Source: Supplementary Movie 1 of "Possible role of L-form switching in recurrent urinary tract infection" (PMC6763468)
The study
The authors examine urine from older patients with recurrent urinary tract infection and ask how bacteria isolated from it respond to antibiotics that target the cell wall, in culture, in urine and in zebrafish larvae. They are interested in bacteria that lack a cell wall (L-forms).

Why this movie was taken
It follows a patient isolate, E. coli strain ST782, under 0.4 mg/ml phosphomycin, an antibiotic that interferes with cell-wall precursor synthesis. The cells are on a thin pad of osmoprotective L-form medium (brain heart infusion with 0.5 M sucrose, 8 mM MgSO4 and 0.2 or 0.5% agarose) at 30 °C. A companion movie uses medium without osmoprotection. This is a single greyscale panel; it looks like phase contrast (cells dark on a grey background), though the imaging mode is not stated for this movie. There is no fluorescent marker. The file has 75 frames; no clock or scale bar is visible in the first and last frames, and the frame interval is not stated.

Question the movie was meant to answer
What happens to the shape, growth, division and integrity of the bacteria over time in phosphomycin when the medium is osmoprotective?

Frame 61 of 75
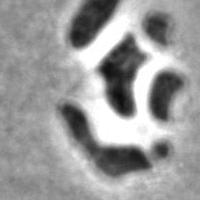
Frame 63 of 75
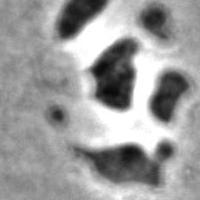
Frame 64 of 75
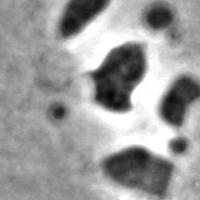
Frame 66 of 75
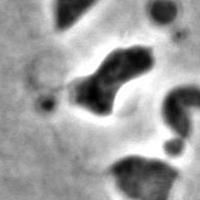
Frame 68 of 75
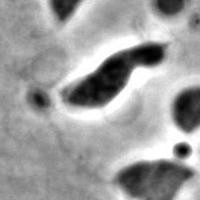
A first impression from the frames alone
Concave notches in the cytoplasm coincide with translucent blisters. Seen: a pale rounded bulge nestles in one hollow flank by frames 61-64. A translucent dome is then visible outside the notch that opened on the other flank at frame 64, and it broadens as the flank smooths. The notes treat the notches as soft-membrane deformation and the domes as separate periplasmic swelling. Inference: they may be one event, with a fluid-filled periplasmic blister under lifted outer membrane denting the inner membrane, so that points and arms are cytoplasm squeezed between blisters. The reverse order, where the cytoplasm retracts and leaves slack outer membrane, is equally open. The hollow flank of the side bud at frames 60-66 could hide a similar blister, but none is clearly seen there.

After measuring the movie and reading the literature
Pale pockets beside dented wall-less bacteria
In one antibiotic-treated E. coli cell two pale pockets sit beside hollows, but one outlasts its hollow and three clearer pockets in a sister movie lie mainly on flat or outward-curved edges, so pockets need not dent the cell and most likely are the already described gaps between its two membranes.

This rests on one cell and two pockets, without a membrane marker. The cell is an E. coli L-form, wall-less and soft, growing under a pad in fosfomycin. The first reader saw pale blisters in hollows of the dark cytoplasm and asked whether they were one event.

The sight is partly confirmed. A grey-white cap bridges two horns on the left flank at frames 62-66, and a faint dome line is resolved on the lower right from frame 66 to 75. Two of two pockets first appear at hollow flanks. The dome is local, unlike a phase fringe. Hollows are measurable earlier, at frame 59 on the left and 64 on the right, but this order is unsafe because clipped halo could hide small pockets.

That the pockets push in the cytoplasm is not supported. At frame 70 the cell pinches off a lobe and its right flank turns convex, with 6-9 concave edge points in frames 64-69 and 0-1 afterwards. The dome remains for six frames, 22-23 px out, with no further gain. The left hollow shrinks while its cap is visible. Some measurements point the other way: dome distance rose from 24 to 29 px at frames 66-68, outer lines favoured concave edge at frame 66, and shallow hollows returned elsewhere after frame 73.

Supplementary Movie 3 supplies three clearer pockets. The same curvature measure that finds the Movie 1 notches found mainly flat or convex edge under all three; the largest had a few concave points, most as a division furrow formed. That pocket roughly doubled in width. An earlier hand-picked chord gave an inward edge for the small one, not reproduced. Movie 3 is drug-free, so it shows what pockets can do, not what happened here. Supplementary Movie 4 has notches without a resolvable pocket, limited by halo. The pairing recurred in none of four other movies.

I favour withdrawal of deforming cytoplasm from slack outer envelope, at about 60%. The dome keeps station with a pad line, which fits a left-behind envelope but equally a pad mark; earlier cell outlines did not match it. The identity of the pale space is inferred.

The source paper already calls phase-pale crescents typical of Gram-negative L-forms, probably from local membrane separation, and shows them in Figs 2e,f and 4c. PMC7991099 describes enlarged periplasm, outgrowing outer membrane and confinement-dependent amoeboid shape. What remains new is a coincidence in one cell. Two-colour imaging of cytoplasm and periplasm would settle it.

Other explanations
1. A fluid-filled blister pushes the inner membrane in: about 15%. For: 2 of 2 pockets first seen at hollows; the left cap ends on the horns; distance rises at f66-68. Against: 3 of 3 Movie 3 pockets do not dent; the Movie 1 dome outlasts its notch; left hollow shrinks under its cap. Halo keeps it open for this cell.

2. The right dome is a pad mark or fluid margin: about 20%. For: it moves with a pad line, not the cell centroid; that line runs near the lower cell's former outer margin (approximate). Against: the arc matches no registered earlier dark outline, and it meets the cell corner at f70-72. This test came out ambiguous and is the main threat to calling the dome envelope.

3. Phase halo or fringe: about 5%. Against: the arc is local, has ends and does not encircle the cell.

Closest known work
PMC6763468 (source; opened): same pale crescents, attributed to local membrane separation; no notch pairing or timing.

PMC7991099 (opened in passages; figures not viewed): nearest outside paper. E. coli L-forms in a microfluidic device: visible outer membrane, enlarged periplasm, whole cell enlarging faster than cytoplasm in low Mg2+, cytoplasm dividing into small portions while the outer membrane stays intact, and amoeboid deformation needing a narrow ceiling. Same: slack outer membrane and confined, deformed L-forms. Differs: device, mostly other drugs or strain, and no notch-pocket pairing in passages read. It also reports that fosfomycin cells at the taller 1.1 um ceiling did not form a large periplasm, which limits the match.

PMC13074047 (opened): electron microscopy of stable L-forms; one keeps outer membrane and periplasm. PMC9603335 (opened): no match for terms. PMC6463199 (opened): nothing relevant in passages read. PMC7264237, PMC8386018: search results only.

Left as new: only the pairing of 2 pockets with 2 hollows in one cell, which is too little to establish a phenomenon.

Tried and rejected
Flank profiles: clipped before about f62. Arc search: too loose; no overall enrichment, but enrichment at f66. Drift by phase correlation: noisy. Backward arc tracking failed at f68-67. Imprint overlay: no match, approximate registration. Chord measure in Movie 3: large pocket +0.5 to +8 px at f3-9 (f1 noisy), lower pocket near zero, small pocket inward at f5-9 but positive at f3; chord ends by eye, replaced by an end-independent measure with a positive control. Debris tracking in Movie 3: not used, debris may be pushed. Side bud's hollow flank: no pocket resolved. Dropped from my first draft: that the left hollow was clearly measurable at f58 by area, and that no notch returned after f70.

